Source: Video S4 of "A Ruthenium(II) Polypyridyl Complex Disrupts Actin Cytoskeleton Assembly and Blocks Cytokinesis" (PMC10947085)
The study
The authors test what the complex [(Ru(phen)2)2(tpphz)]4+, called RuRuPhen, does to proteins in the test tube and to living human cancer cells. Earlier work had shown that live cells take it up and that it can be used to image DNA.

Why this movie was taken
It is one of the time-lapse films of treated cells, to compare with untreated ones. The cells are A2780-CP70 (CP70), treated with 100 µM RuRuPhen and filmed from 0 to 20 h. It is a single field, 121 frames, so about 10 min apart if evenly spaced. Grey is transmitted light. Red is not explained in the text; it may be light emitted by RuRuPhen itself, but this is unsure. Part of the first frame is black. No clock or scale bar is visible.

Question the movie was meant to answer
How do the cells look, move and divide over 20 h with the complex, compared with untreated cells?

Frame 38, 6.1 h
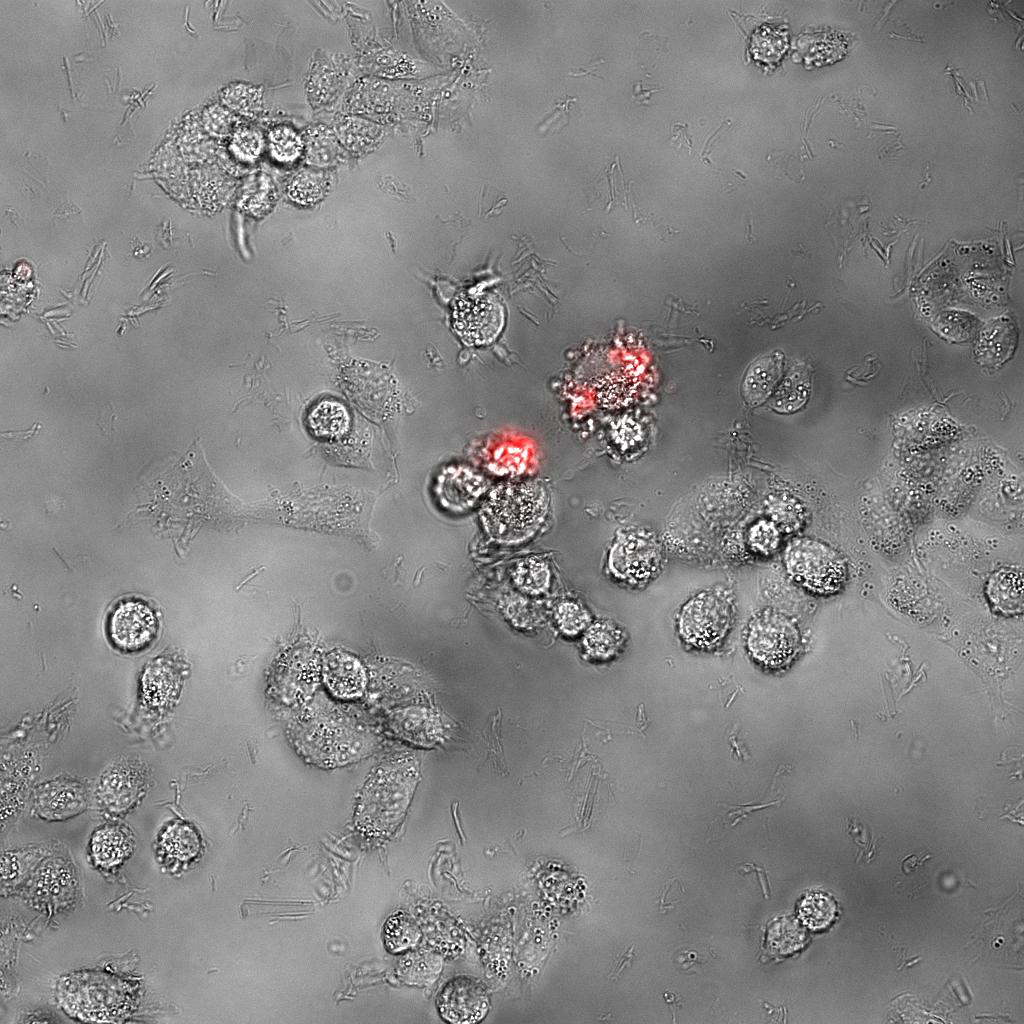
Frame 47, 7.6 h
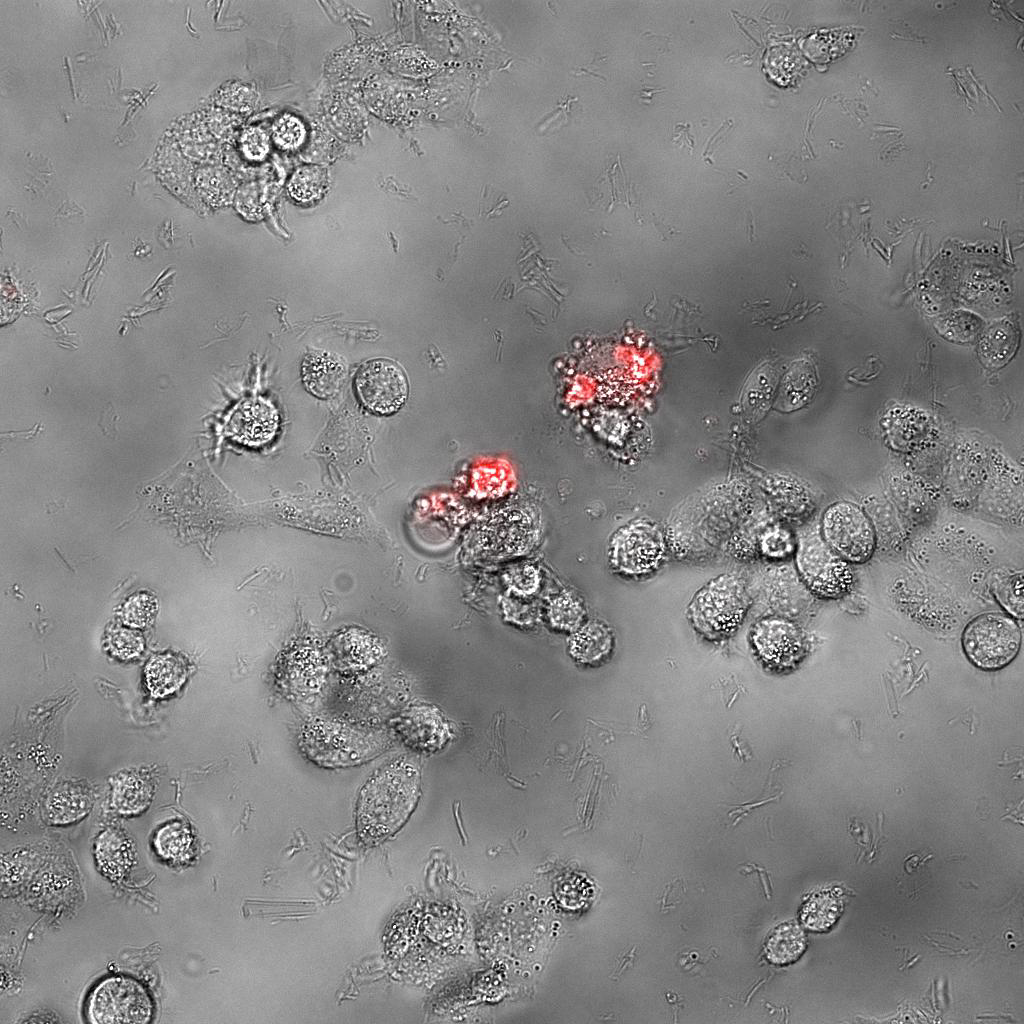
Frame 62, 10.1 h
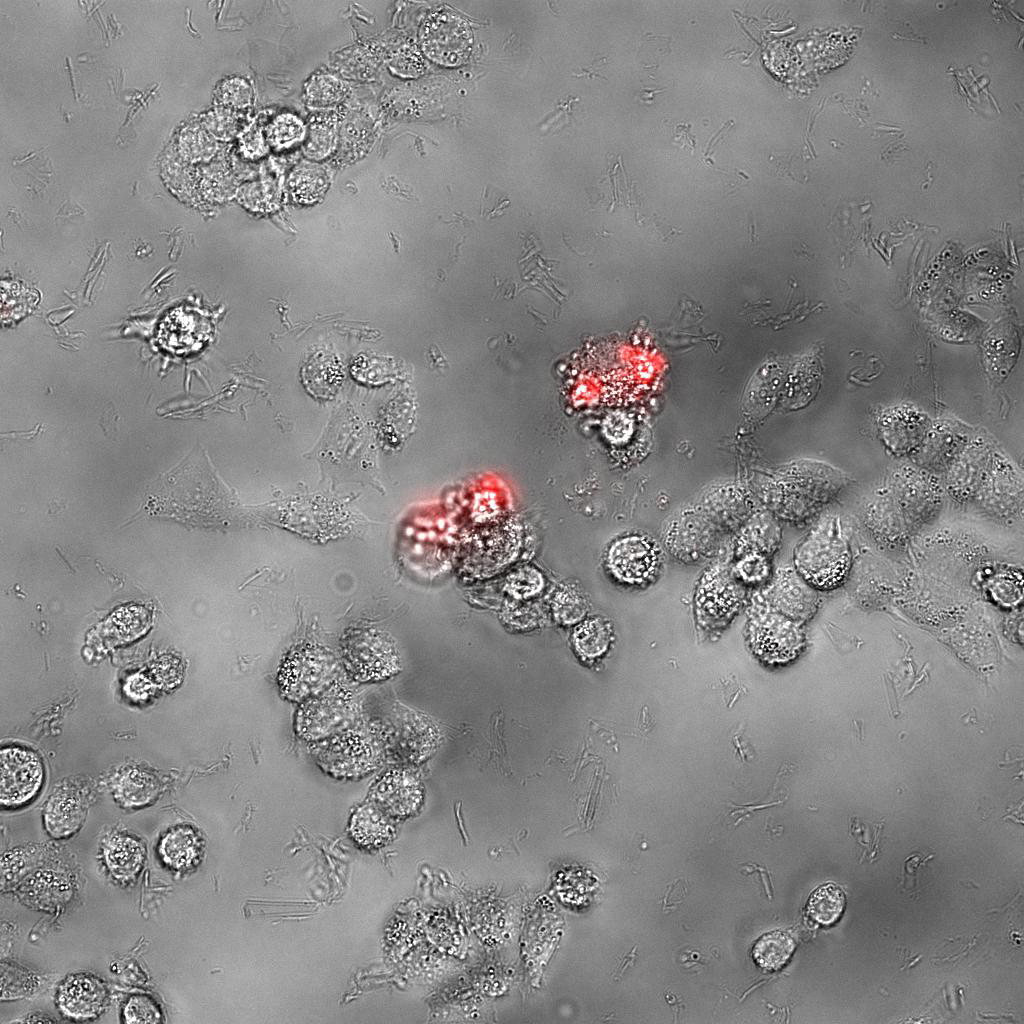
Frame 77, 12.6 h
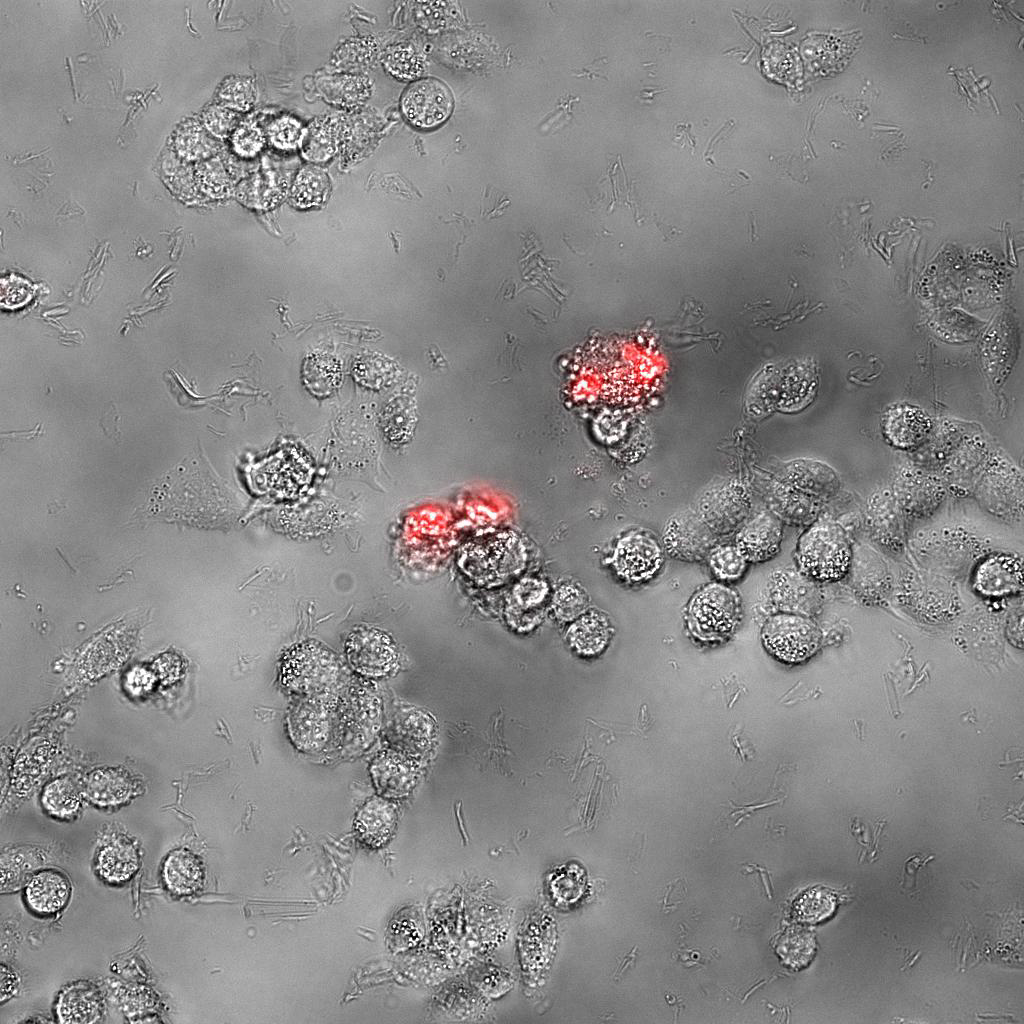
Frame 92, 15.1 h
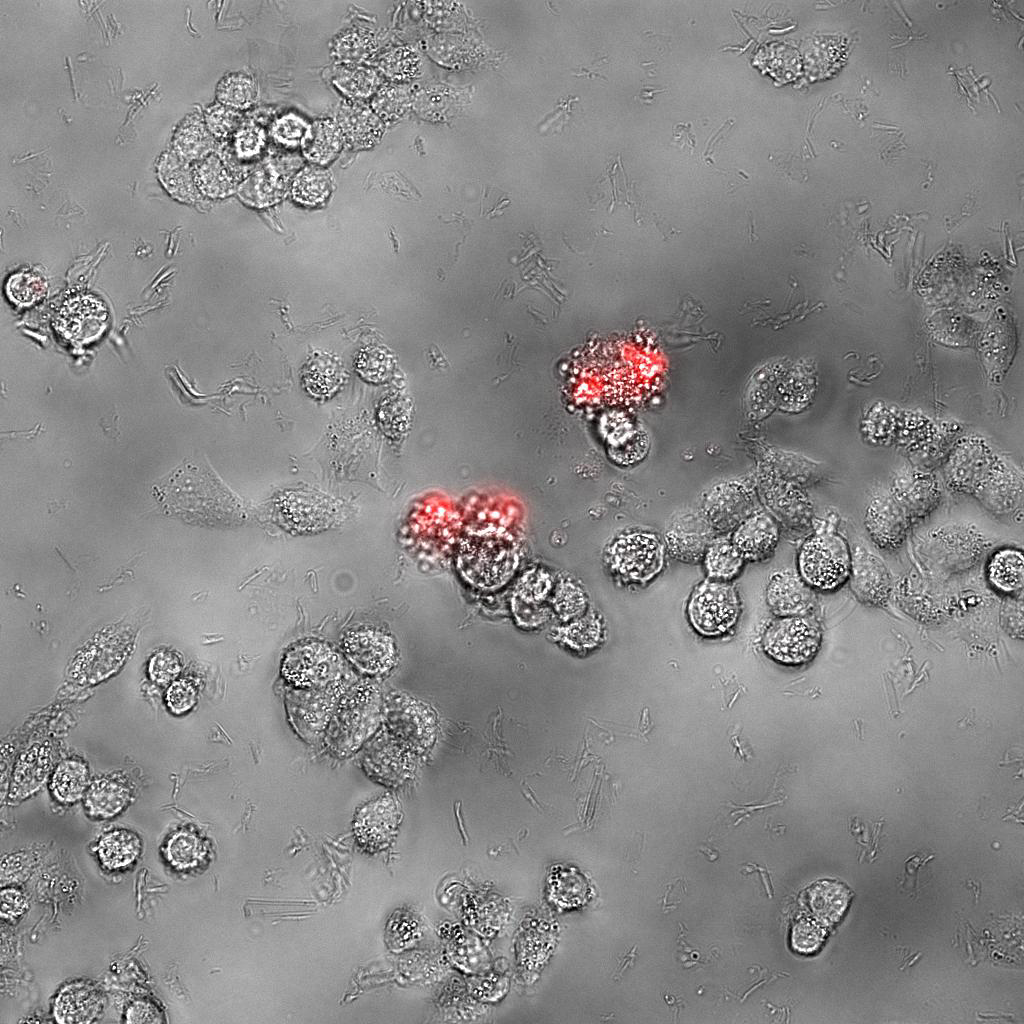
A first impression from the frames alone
Daughter cells stay joined as a compact dumbbell for about 14 h after furrowing. Seen: the mother was attached and spindle-shaped. After furrowing, the two daughters stay in contact in every sheet panel to 20.0 h. The pair changes orientation and is briefly irregular (about 16.0 and 18.2 h), but neither daughter leaves or regains the mother's spread form. They have no other neighbours, so crowding does not hold them together. Known: daughters usually respread and separate after abscission, and an open report cited in the summary says the complex blocks late cytokinesis. Inference: the furrow may complete while an intercellular bridge persists, so counting furrows would miss the defect. Poor adhesion with ordinary cell-cell contact is the main alternative. The notes followed this pair only to about 7.6 h.

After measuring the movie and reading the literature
Treated daughter cells part, rejoin and roll together
In one drug-treated cancer cell that divides, the two daughters stay rounded and paired for 14 hours, but they draw apart for about four hours and then swap places around each other; the film cannot show whether any link left over from division still joins them.

What cannot be settled comes first: whether a bridge joins these daughters needs a midbody marker or dye transfer, and this transmitted-light film has neither. Everything below about cause is inference, and the core history concerns one pair.

A spindle-shaped CP70 cell rounds and furrows at frame 36. Its daughters remain together, untouched by other cells, for about 14 h, and neither regains the mother's spread form. So far the first reader is right. "Compact dumbbell" is not. From frames 48 to 72 the bodies draw apart (median centre distance 48 to 61 px) along a nearly fixed axis (SD 2.6 degrees), with ruffles between them. From frame 73 they are in broad contact (41 px) and the axis wanders (SD 20.7 degrees). The more granular daughter is upper-right in all 48 measured frames to 84, lower-left in 25 of 25 frames from 86 to 115 (24 of 25 after normalising), and upper-right in 4 of 4 at the end. A second texture measure is weaker (6 of 11 in frames 73-84). With the pictures this indicates two exchanges of place.

Is pairing the drug effect? Of five untreated pairs that could be followed, four stayed adjacent for some 3-8 h, and one moved apart. None could be followed alone for 14 h, so duration is not compared. Spreading differs more. Both daughters flattened within about 1 h in 5 of 6 untreated divisions; in 8 treated divisions both respread in 3 (more slowly), one of two in 1, and neither for hours in 4, two of those in a clump. These are hand-picked, and a round untreated pair of unknown origin in S2 goes the other way.

My reading, at about 60%, is that poor respreading and ordinary adhesion keep this pair together. A tether of about 6 h, released near frame 73, is the more novel option at 12%; a hidden bridge for 14 h is not excluded.

The source paper already reports delayed abscission, with a bridge followed for about 70 min, more midbodies, and reduced spreading and migration. Other opened papers link adhesion or actin to late cytokinesis. What is left is the long history of one pair: a mild extension of a reported phenotype.

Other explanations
1. A bridge lasts several hours and is cut near frame 73, freeing the axis: about 20%. For: axis SD 2.6 to 20.7 degrees as the distance falls 61 to 41 px. Against: facing protrusions anchored to the dish give the same trace; one pair only; no bridge traced after frame 48.
2. A bridge persists all 14 h: about 12%. For: the paper's midbody evidence; a flexible bridge survives rolling. Against: no neck seen late and none needed for broad sliding contact. Rolling does not exclude it.
3. Cells sick or dying: about 6%. Against: ruffling to the end, no red in the pair. No viability marker exists.
4. Artefact of tracking or frames: about 2%. No duplicates, small drift. The place exchange depends on a texture label that could be affected by focus; parting and rejoining do not.

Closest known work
Nearest: PMC10947085 (source, opened): same cells and drug, delayed abscission and reduced spreading. Left as new: only the 14 h history of one pair (parting, rejoining, rolling).
PMC5058720 (opened, passages): unattached or FAK-inhibited fibroblasts furrow but do not finish abscission. Same link of adhesion to late cytokinesis; different cells, no drug of this kind, hours only.
PMC9730121 (opened, passages; review): daughters pull apart, then move together 10-15 min before abscission. Resembles phases ii-iii, much faster.
PMC10908825 (opened, passages): CK666, cytochalasin D or latrunculin A affect late abscission; it also cites work in which latrunculin B did not change abscission timing.
PMC10104879 (opened, passages): mitotic cells weaken matrix and strengthen cell-cell adhesion; not post-division pairs.
PMC9943890 (opened, passages): rotation of T84 colonies, not pairs in the passages read.

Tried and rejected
Mask gap as proof of bridge loss: rejected, ruffles join or leave masks regardless (17 of 25 phase ii frames joined). Search for a straight bridge as in Fig. 5a: only a tapered neck to about frame 48. Adjacency as the drug effect: rejected on 4 of 5 untreated pairs for 3-8 h, but not tested to 14 h. Small round untreated S2 pair (frames 20-62): stays paired and round about 7 h, which goes against drug specificity, but its division was not seen and it lies on spread cells, so it is not in the counts. S2 also holds many round clumps. Second texture measure: only 6/11 in frames 73-84. Full division counts per film not done; the choice of pairs was not blinded. Literature searches on rolling or unspread pairs gave no match.

